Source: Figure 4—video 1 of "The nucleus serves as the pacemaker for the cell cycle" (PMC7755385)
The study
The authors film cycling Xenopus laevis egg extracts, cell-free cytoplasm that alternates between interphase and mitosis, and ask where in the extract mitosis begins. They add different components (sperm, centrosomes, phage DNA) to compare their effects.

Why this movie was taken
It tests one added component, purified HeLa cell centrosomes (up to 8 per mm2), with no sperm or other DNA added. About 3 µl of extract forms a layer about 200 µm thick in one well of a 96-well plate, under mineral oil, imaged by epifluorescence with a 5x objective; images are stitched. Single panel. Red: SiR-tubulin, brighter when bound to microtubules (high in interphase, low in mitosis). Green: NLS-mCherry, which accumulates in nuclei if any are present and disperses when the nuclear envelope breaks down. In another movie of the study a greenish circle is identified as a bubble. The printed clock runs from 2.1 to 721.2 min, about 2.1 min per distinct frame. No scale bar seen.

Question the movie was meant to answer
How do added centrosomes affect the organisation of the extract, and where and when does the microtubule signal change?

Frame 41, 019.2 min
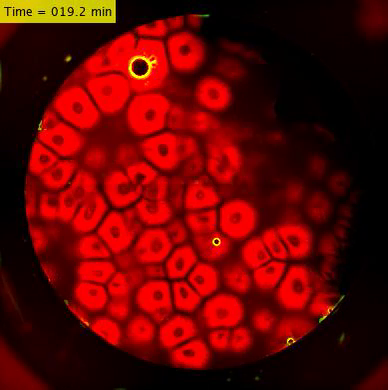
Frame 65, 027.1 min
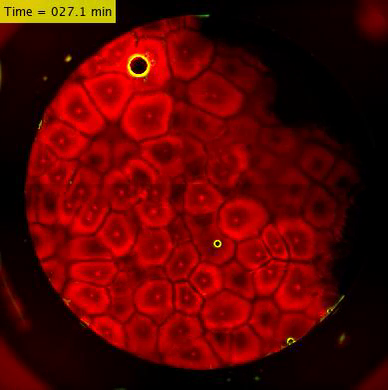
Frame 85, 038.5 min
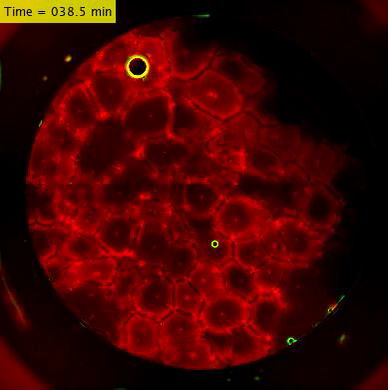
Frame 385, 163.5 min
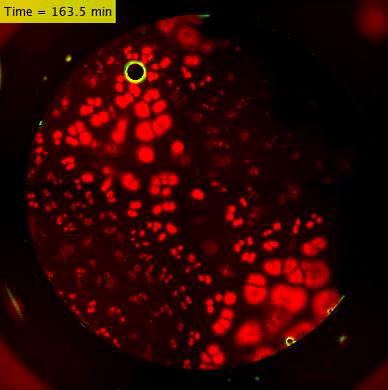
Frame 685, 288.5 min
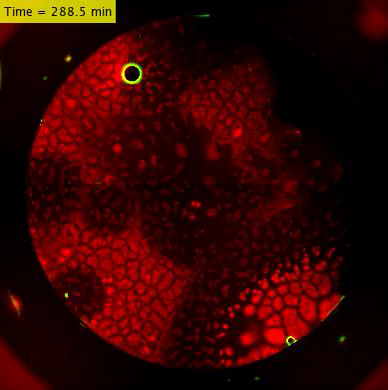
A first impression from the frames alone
Regions with fewer, larger asters go through mitosis earlier than centrosome-dense regions. Seen: at 163.5-165.4 min the coarse upper-left and lower-right zones already have large regrown asters, while the finely divided left, lower-left and upper-right zones still have small foci. The same order shows at 227.1 min, and the coarse lower right loses microtubules early at 248.1 min. At 146.2 min, before this mitosis, the upper left is coarse and the left and upper right are fine, so the size difference does not only reflect being earlier or later in regrowth. Inference: dense centrosomes or many boundaries might delay local Cdk1 activation, for example by sequestering regulators. Alternatively, fast-cycling regions might complete fewer centrosome separations, or local composition might set both. This goes beyond 'centrosomes do not set timing': the visible trend runs the other way.

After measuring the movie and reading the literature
Early patches: timing real, size link weak
In one well of frog-egg extract with added centrosomes, the same two patches enter mitosis early in all four measured cycles, and coarser patches tend slightly to go first in the well's interior, but zone comparisons break the rule and no other well shows it beyond chance.

What cannot be settled here comes first: no centrosome titration, thickness map or Cdk1 sensor is available, so no cause can be tested.

The extract contains purified centrosomes. Each mitosis erases the microtubules and each interphase regrows asters that tile the layer. The first reader proposed that patches with fewer, larger asters go first.

The order is real. In 4 of 4 measured mitoses the lower-right edge leads, by 3.1 to 7.1 min, and the upper-left interior is also early; the lower left and upper right are late. The map barely changes between cycles (rho 0.83-0.96).

The frames cited for aster size mostly show regrowth. At 163-165 and 227 min, bright aster area follows how early a place divided (rho -0.73 to -0.79), not the compartment density measured before the 157 min mitosis (rho near zero).

I therefore measured density at the same stage of each point's own interphase. Over the whole well the link is weak: 2 of 8 cycles pass a rotation null, and the joint test gives p=0.069. In the interior it is stronger: seven of eight cycles are positive and the joint p is 0.014. That counts against pure coincidence. But individual zones break the rule. The lower left was coarsest before the 157 min mitosis and was late, and before 219 min four zones of nearly equal density differed by up to 8.5 min. Density also has no consistent relation to local period.

Among three other wells, none passes p<0.05. The aphidicolin well is borderline in the same direction (p=0.056). The phage-DNA well tends the other way without passing, and its nuclei confound it. The well without centrosomes gives equally large but non-significant values, so a cause specific to centrosomes is not shown. Early foci in the main well correlate with earlier, not later, first mitosis, though few were detected.

The best reading is that persistent sources set the order and mostly happen to overlap coarse patches, with a small interior density trend possible. Thickness could set both; brightness, a crude proxy, hints at this only in the early cycles.

The source paper's Figure 4C already maps these sources in this well, and its text says sources lie about as far from centrosomes as chance predicts. It does not test local density in what I read. The nearest published idea is from Nolet et al.: fewer nuclei, faster cycles, and pacemakers where nuclei are most separated. What remains new is a weak interior trend in one well. It does not justify saying that dense centrosomes delay mitosis.

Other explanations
1. Dense centrosomes or boundaries slightly delay mitosis. For: interior joint p=0.014, aphidicolin well p=0.056. Against: late coarse lower left, mixed period sign, no link with phage DNA (nuclei confound), similar size of rho without centrosomes. Centrosome-like foci at 10.4 min correlate the other way with the first measured mitosis, rho -0.39 to -0.48, though only 35 foci were detected and dim areas are under-counted. About 15%.
2. Thickness or composition sets both. For: brightness went with earlier mitosis in the first three cycles analysed (rho -0.42, -0.35, -0.26) and with coarser compartments (-0.13, -0.28, -0.08). Against: the link is gone by about 190 min, and removing brightness and edge distance changes rho little; brightness is a poor thickness proxy. Untested. About 20%.
3. Early regions complete fewer centrosome divisions. For: some lower-right compartments stay large until about 205 min. Against: lower-right density rises 2.83 to 6.56 against 2.82 to 6.72 for the well. About 5%.

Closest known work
PMC7755385 (opened; source): same well and timing maps; concludes centrosomes are weak sources; does not test local density. PMC7314552, Nolet et al. 2020 (opened in passages), nearest in idea: extracts with fewer nuclei cycle faster, and pacemakers sit where nuclei are brightest or most separated. Same: sparse goes earlier. Differs: nuclei in tubes, explained by nuclear import, and centrosomes found dispensable. Left as new would be a weak interior aster-density trend in one well, not established elsewhere. PMC5922972 (not opened, abstract only): isolated droplet cells adjustable in size and period. PMC11237086 (not opened): wave speed against cytoplasmic concentration.

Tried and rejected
Three segmentation settings: whole-well rho from -0.15 to 0.46, strongest early, so values depend on settings. Density at a fixed clock time instead of stage-matched: rho -0.13 to 0.27, weak. Excluding the lower-right source: little change. Local period instead of phase: mixed sign. First-pass timing put the fast top zone of two other movies in the wrong cycle; fixed by following each point from cycle to cycle. The joint interior test was run last and went against my first reading, so I lowered its probability. Sensitivity: the density measure sees the rise from 2.8 to 6.7 per 1000 px and later persistence of 0.57-0.74, but only 0.13-0.35 early, so small early effects can be missed. Nulls are rotations of one well's map, not independent wells. Repeated images (231 near-identical steps) do not affect order; saturation was at most about 2.4% of pixels in frames sampled.

